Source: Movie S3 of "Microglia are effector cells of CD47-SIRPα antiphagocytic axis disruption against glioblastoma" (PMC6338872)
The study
The authors graft human glioblastoma cells into the brains of immunodeficient mice with colour-coded myeloid cells, block the "don't eat me" signal CD47 with an antibody, and study resident microglia and blood-derived macrophages.

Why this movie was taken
It is the live view of a treated tumour. Two-photon imaging through a cranial window in an anaesthetised NSG-Ccr2(RFP/wt) Cx3cr1(GFP/wt) mouse grafted with T387-EBFP2 cells and given anti-CD47 (Hu5F9-G4); the related figure is after 2 weeks of treatment. Green: microglia (Cx3cr1-GFP); blue: tumour cells (EBFP2); red: macrophages (Ccr2-RFP). One panel, single plane, 65 frames; the caption says 90 min. The printed clock runs 0:00:00 to 0:01:04, one second per frame, so it is probably a frame counter. The colour bar labelled Time is an overlay. Scale bar 50 µm.

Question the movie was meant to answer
How do microglia, macrophages and tumour cells behave over time in a tumour treated with anti-CD47?

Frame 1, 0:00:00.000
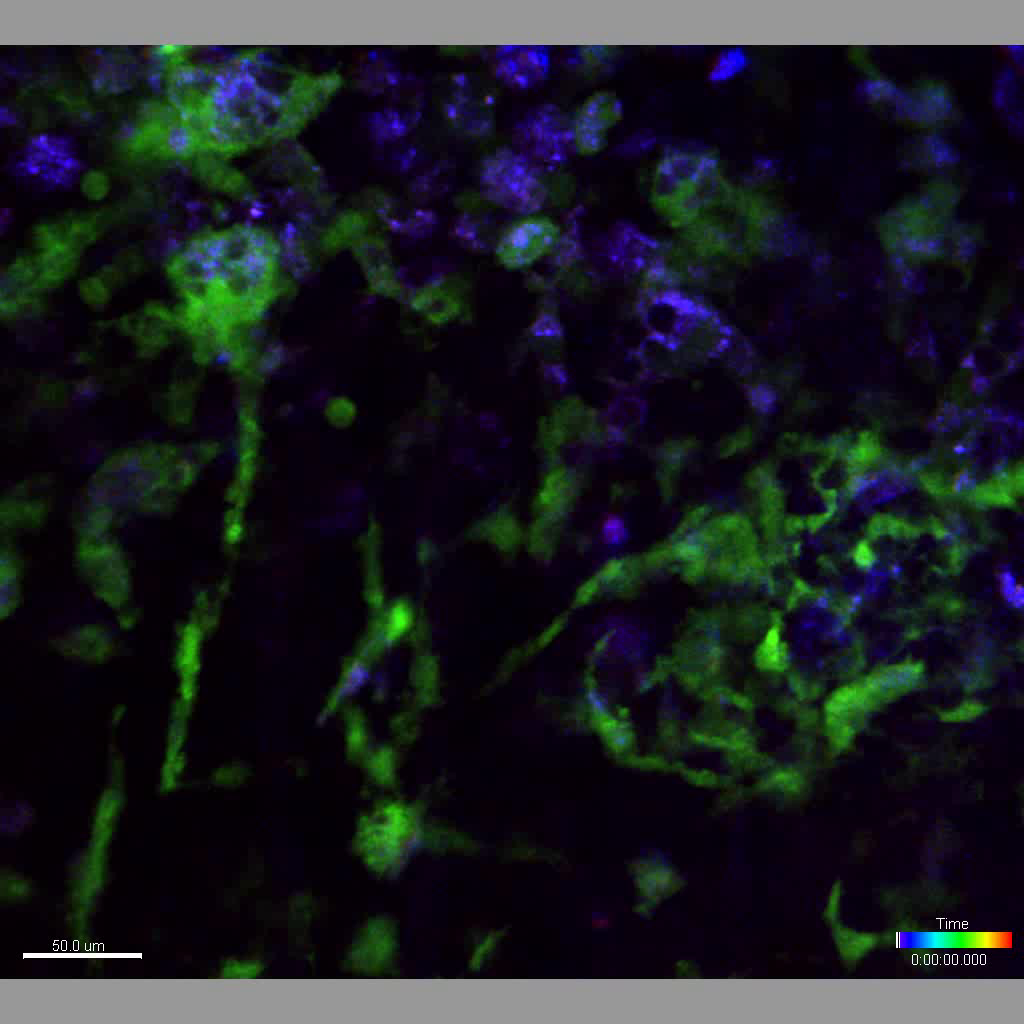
Resident microglia (Cx3cr1-GFP) are meeting human glioblastoma cells (EBFP2) in a living mouse brain. Phagocytes normally spare cells displaying CD47, because it engages SIRPα on the phagocyte and restrains engulfment; NOD-type SIRPα, as in NSG mice, binds human CD47 about 65 times more tightly than SIRPα of other mouse strains (PMC4137956). Hu5F9-G4 blocks that contact, and since NSG mice lack T, B and NK cells, myeloid cells are the main immune effectors left. The movie can show whether microglia or Ccr2-RFP macrophages approach, hold and ingest tumour cells.

At the start, microglia dominate and look reactive: few have the small soma and fine, branched arbor of surveying microglia. Many are swollen or elongated, and some line up in strands more than 100 µm long, perhaps along vessels or fibre tracts. Near the densest tumour cells, large microglia some 40 µm across have a foamy, vacuolated body with EBFP2 signal inside their outline, suggesting ingested tumour material, though overlap in depth or autofluorescence could mimic this. Elsewhere, microglia interlace into a basket around dark spaces and faint EBFP2 signal, perhaps enclosing tumour cells. Much of the EBFP2 signal is granular, so some may be debris. The RFP channel mostly repeats the EBFP2 pattern dimly, as spectral overlap or autofluorescence would, and no cell is dominated by Ccr2-RFP, so macrophages seem scarce in this plane. One frame cannot show active uptake.

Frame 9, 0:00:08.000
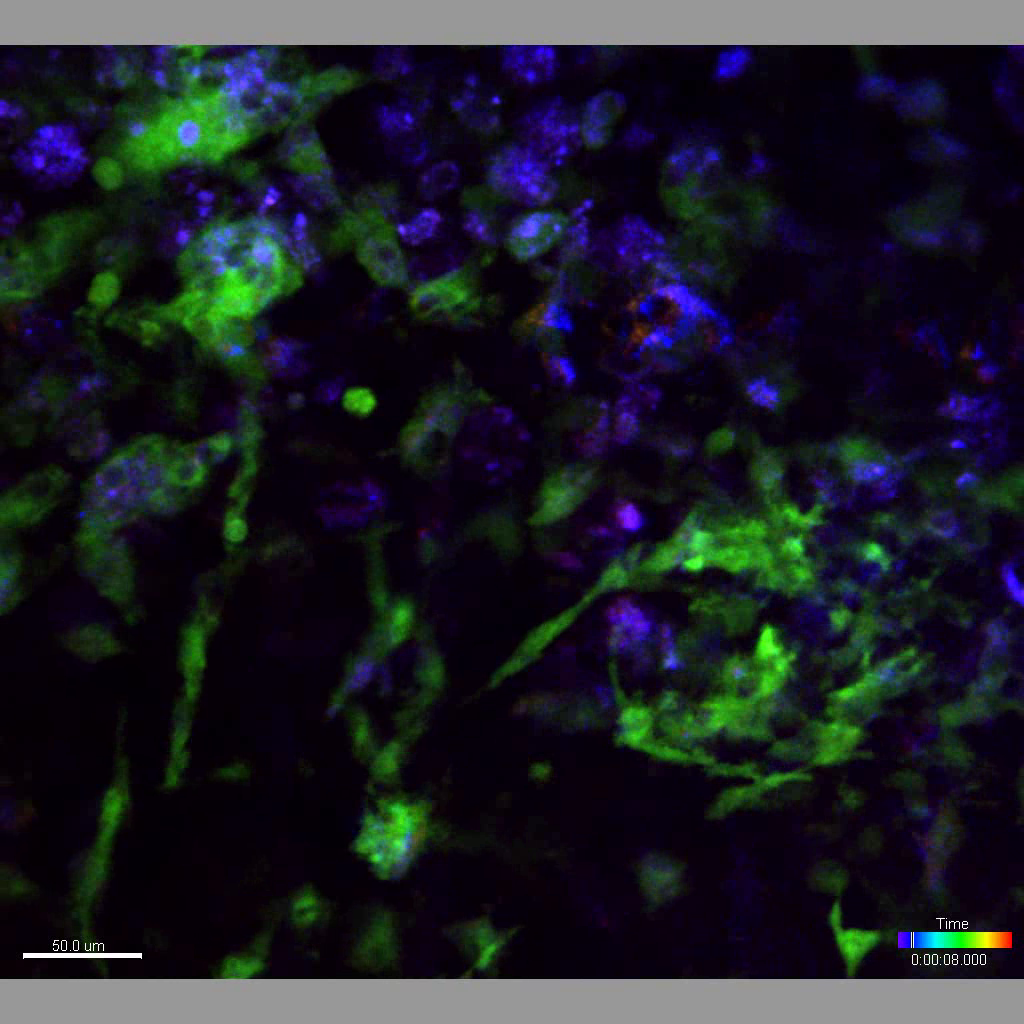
A tumour cell comes into view inside the microglial basket, and the microglia around it seem to thicken, but a change of depth probably explains much of this. Over 8 of 65 frames, probably about 11 minutes, EBFP2 signal inside the basket more than doubles while the upper arm becomes denser with a ragged, fingered edge and the compact central microglial body doubles in area. Meanwhile the long GFP strands nearby dim by about a quarter, as expected if the plane moved toward the basket's level and away from theirs. Actin-driven ruffling could still contribute. The best candidate for real process extension is a smooth microglia on the basket's outer side, which splays into fine projections as an EBFP2 particle about 7 µm wide becomes clear within its outline.

The foamy microglia near the dense tumour keep their EBFP2-positive contents as the tissue shifts, including a rounded inclusion roughly 10 µm across within GFP cytoplasm. This favours ingested material over chance overlap, though I see no engulfment from start to finish. The long strands barely move sideways, so migration is limited.

Ccr2-RFP flecks beside tumour cells are not convincing macrophages: similar fringes come and go between frames, as expected when tissue moves between the recording of one channel and the next.

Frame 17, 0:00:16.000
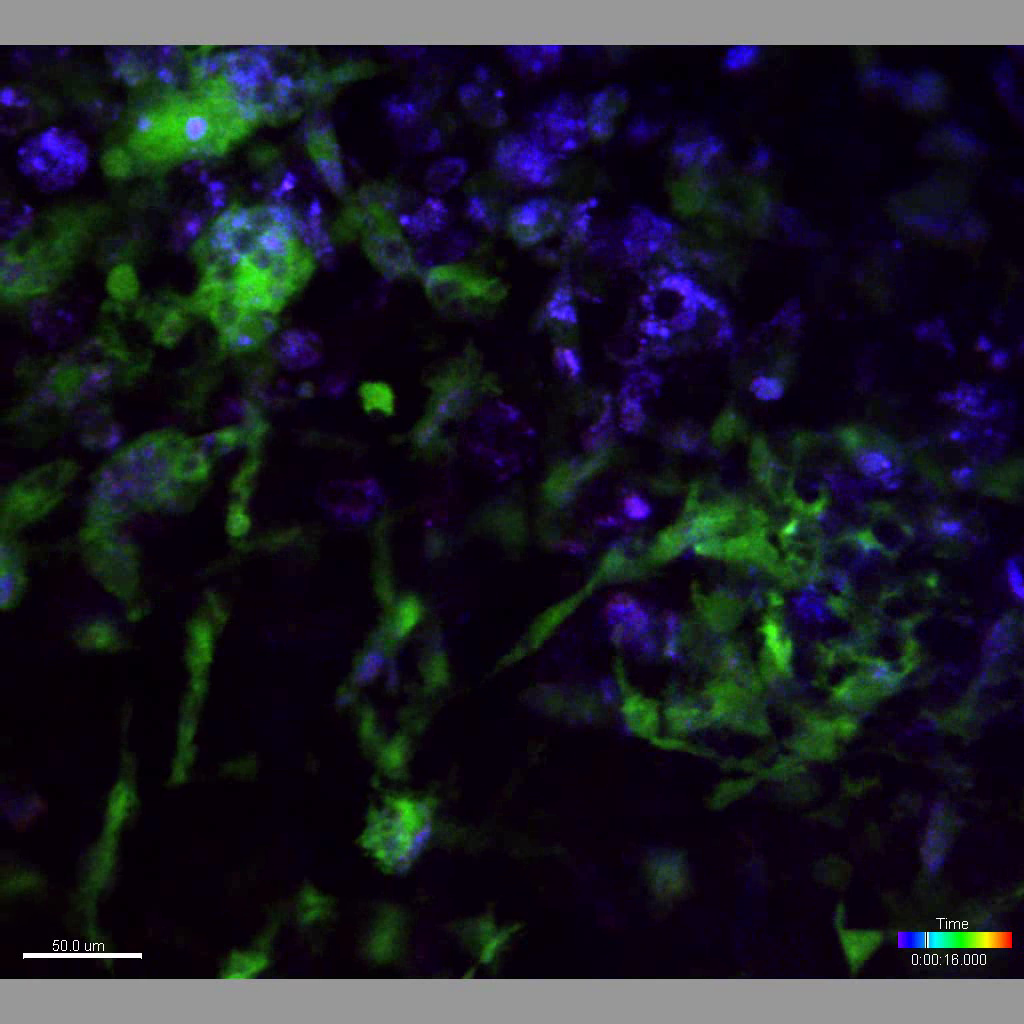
The microglia on the basket's outer side, away from its long tapered process, curl thin processes around dark spaces while holding a particle of tumour material. In about 11 minutes, its projections open into curved GFP arms around spaces up to about 10 µm wide. An EBFP2 particle about 6-7 µm across stays within the GFP outline at the base of these arms throughout; it was there when they formed, so its entry was not seen. The arms could be phagocytic cups still sampling the surroundings or processes wrapping unlabelled cells, since the spaces themselves hold no clear EBFP2.

Much of the basket's other change is probably focal. The bright central body broadens further, then shrinks to an upright streak, while the tumour cell inside the basket brightens and dims with it and the nearby strands do the reverse. That shared rise and fall fits the plane moving in depth and back better than contraction.

A small, round GFP body outside the basket becomes angular and notched, without obvious EBFP2 inside, although its surroundings stay in view; this looks like genuine reshaping.

The foamy microglia keep their vacuoles and EBFP2-positive inclusion at unchanged size, as retained cargo would be. No convincing Ccr2-RFP macrophage enters, so what remodelling is visible is microglial.

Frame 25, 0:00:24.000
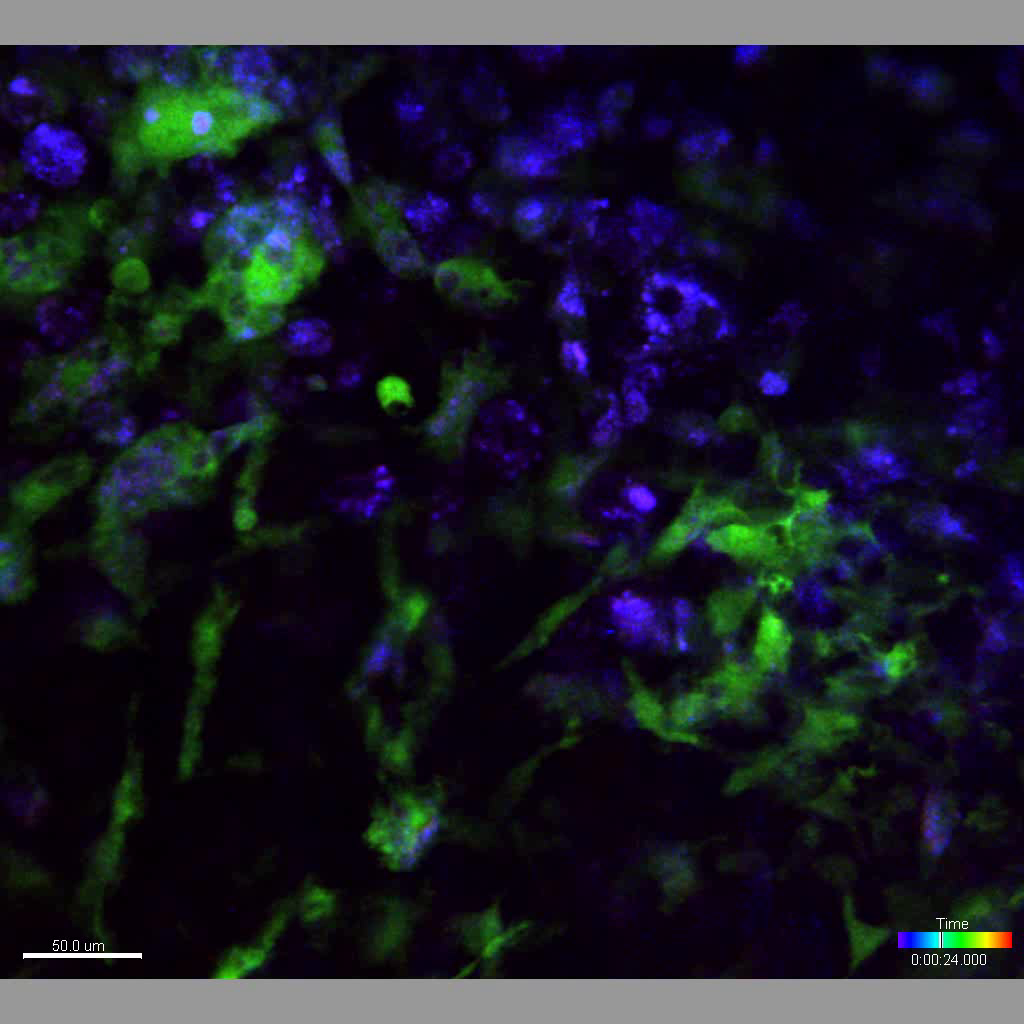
The basket's outer microglia gather their processes against an EBFP2 particle, and the central one builds what may be a phagocytic cup. Over about 11 minutes, the curved outer processes draw into a compact bright GFP knot pressed against tumour material about 6-7 µm across. The particle stays beside or partly under the knot and is not seen passing into it, so this could be a cell gripping a fragment, or a phagosome it already contains. The tip of the upright central microglia swells, sprouts short fingers and becomes a ruffled GFP ring roughly 10 µm across. Actin-driven protrusion could do this. EBFP2 signal lies beside that ring, but none is visibly enclosed.

The whole basket and its tumour cell dim at first and then brighten together while the strands do the opposite, so the broadening of the central body and the change in the lower rim probably reflect the plane returning to an earlier depth.

The upper foamy microglia holds two EBFP2-positive inclusions, a smaller one beside the 10 µm one, both persisting as retained cargo would.

The notched GFP body outside the basket now caps a round dark space edged by a thin GFP rim: perhaps a vacuole or an unlabelled target. No convincing Ccr2-RFP macrophage joins.

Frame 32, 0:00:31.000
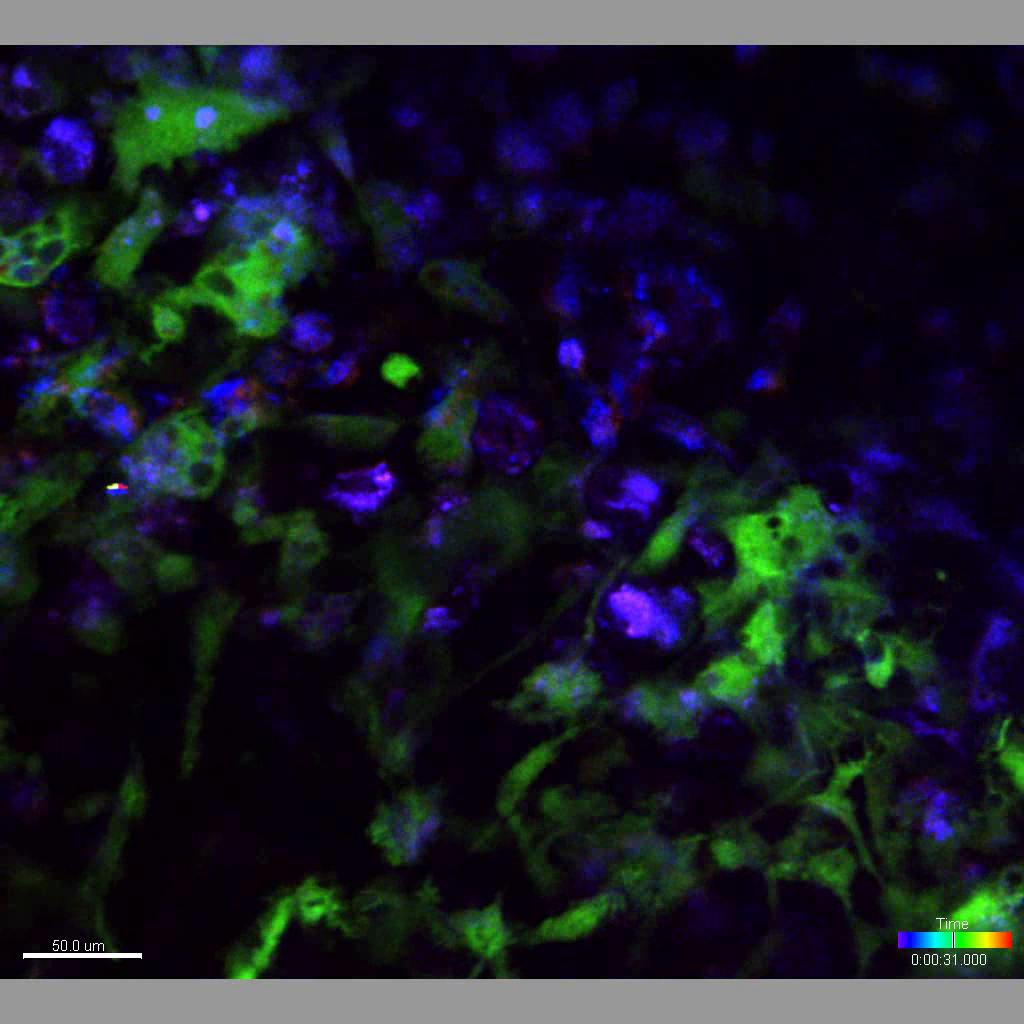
A microglia on the basket's outer side raises a cup beside tumour material, while this plane drifts to another tissue depth. Over about 10 minutes, its compact knot sends up two GFP arms that meet in a ring around a dark space some 7-8 µm wide, then part into a crescent. The EBFP2 particle lies at the base of this cup, overlapping its GFP body, and is only about half as bright at the end. That order would fit phagocytosis, but the dark space holds little EBFP2 and the particle was already against the cell, so drift could account for its dimming as well as ingestion could. The ruffled ring on the central microglia vanishes early without visibly closing on tumour material.

Strands fade as branched microglia and fresh tumour cells appear together beyond the basket, so few other new shapes can be credited to migration. The new level shows sharp-edged dark vacuoles packed into the microglia at the tumour's dense side and in the basket's upper arm. Swollen phagolysosomes or lipid could look like this; most are dark, but a few in the cell at the dense edge hold hazy EBFP2. The upper foamy microglia's two EBFP2-positive inclusions persist despite the drift, strengthening the case for internal cargo.

A rounded microglia below the upper foamy cell becomes an oblique, elongated body, by extension or drift. Ccr2-RFP fringes follow the motion bands, so no macrophage is evident.

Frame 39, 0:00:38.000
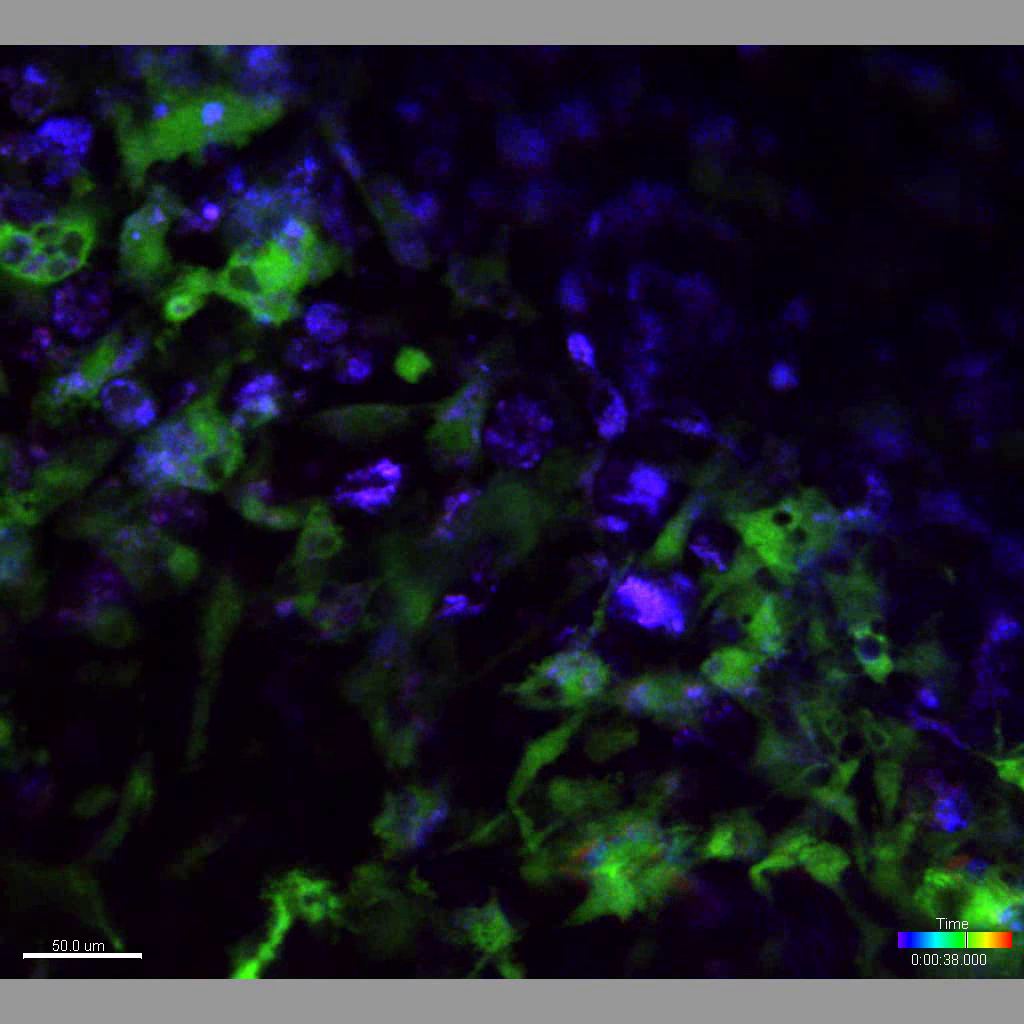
The foamy microglia go on storing material rather than visibly taking up new cells. Over roughly 10 minutes, tissue shift brings more of the microglia at the dense tumour's edge into view: several vacuoles about 5-10 µm wide, separated by thin GFP septa. Most look dark, but some hold an EBFP2 haze brighter than the septa between them. Acid and proteolysis in phagolysosomes could dim ingested EBFP2, though out-of-focus light could also give this haze. The upper foamy microglia keeps both inclusions, the larger still about 9-10 µm across.

Near it, a small rounded microglial body loses its trailing process and becomes a GFP-rimmed oval on a thicker bridge, probably remodelling locally.

Below the basket, an elongated microglia gives way stepwise to a broad, ragged-edged body, by spreading or a depth change, since branched neighbours also change. The outer crescent closes again into a ring around its dark space, with a fading remnant of the EBFP2 particle at its base. Both the ring and the particle are dimming while another tumour fragment nearby stays bright, so the particle may simply be leaving the plane; uptake is possible but not shown. Ccr2-RFP appears only as fleeting fringes, so no macrophage is evident.

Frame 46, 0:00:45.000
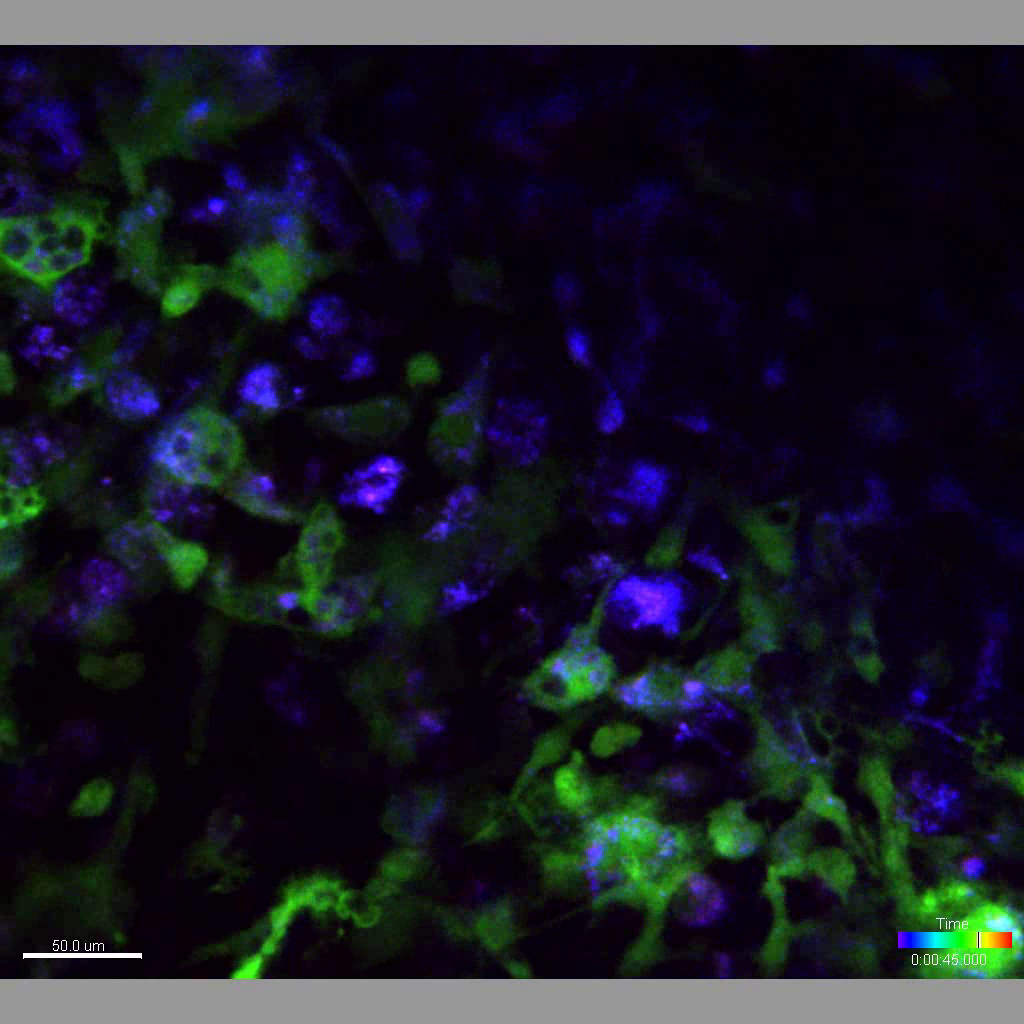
Cargo-laden microglia look more widespread than the earlier planes suggested, although the tissue is still drifting and no tumour cell is seen being swallowed. Over about 10 minutes, the broad, ragged microglia below the basket resolves into a body roughly 40 µm across, peppered with EBFP2 puncta a few micrometres wide. The puncta appear stepwise and persist over several frames. They fit tumour fragments in phagosomes, probably taken up earlier, though tumour material just above or below is not excluded.

On the tumour side, a hazy microglia sharpens into a rounded cell with vacuoles and EBFP2 signal, and a spindle-shaped neighbour reveals dark vacuoles. The microglia at the dense edge keeps its septa and hazy vacuoles.

The basket's upper arm, the outer crescent and the upper foamy microglia fade together, which points to depth change rather than retraction or digestion. A separate thick GFP process, in the tumour-poor tissue below the strands, ends in a lacy ring and a fine hooked extension that may be probing. Ccr2-RFP again flashes only in fringes, so no macrophage is evident.

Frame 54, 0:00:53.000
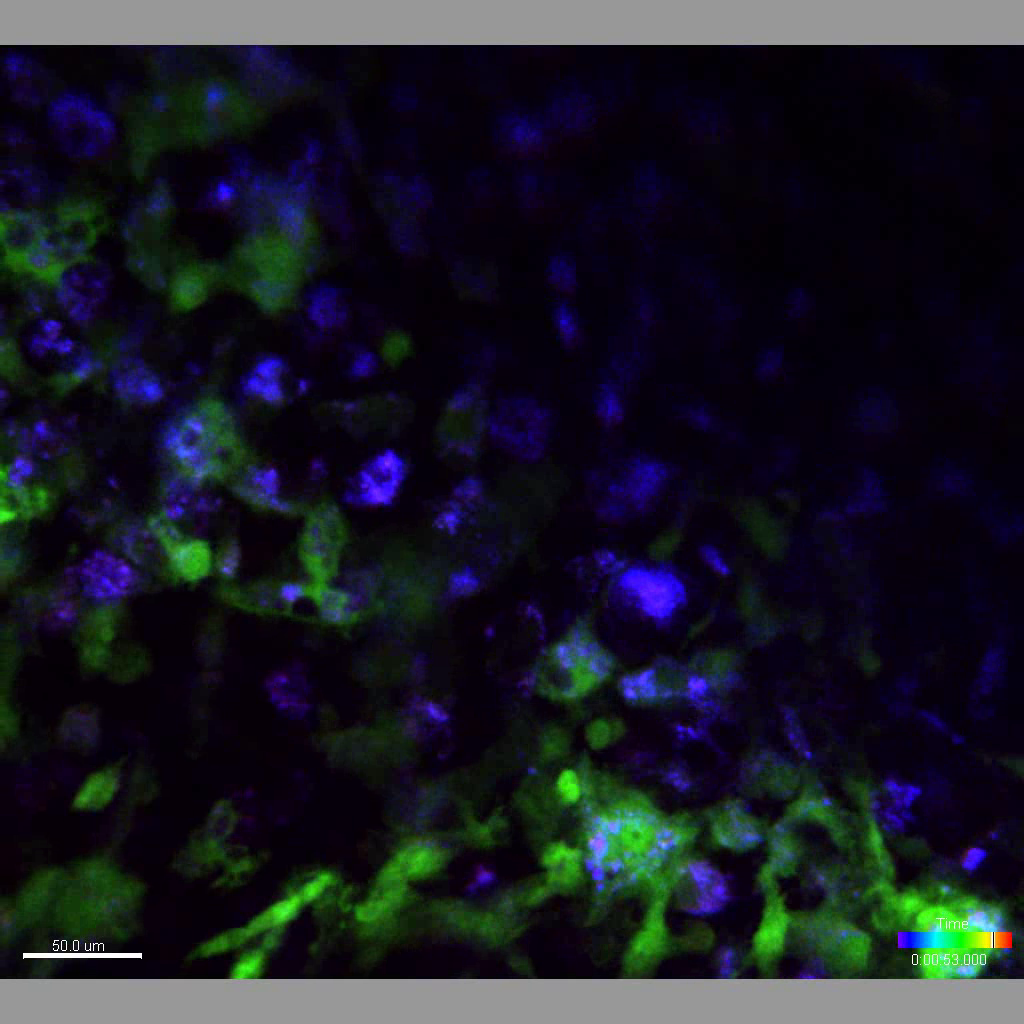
The cargo-laden microglia hold what they already contain, and still none is seen swallowing a tumour cell. Over about 11 minutes, the broad microglia below the basket keeps its place and its EBFP2 puncta, which surround a clear GFP-filled centre, probably the nucleus, and cluster along one edge, while neighbouring branches fade. Puncta that crowd around a nucleus and stay there favour phagosomal fragments over chance overlap, with no obvious clearance. A rounded tumour cell about 20 µm across stays against its margin without being visibly enclosed, so contact alone has not led to uptake here.

Nearby, a large, bright tumour cell smooths in outline but persists as thin GFP processes beside it disappear. Branched microglia farther out fade too, so this is probably depth drift rather than release.

The thick process in the tumour-poor tissue loses most of its lacy, hooked tip as a second GFP strand emerges alongside it, so the hook may have been part of another level of the same cells rather than a probing tip. The septate microglia blurs, and the rounded, vacuolated one becomes angular, by reshaping or drift. Ccr2-RFP appears only as transient fringes, leaving macrophage involvement unsupported.

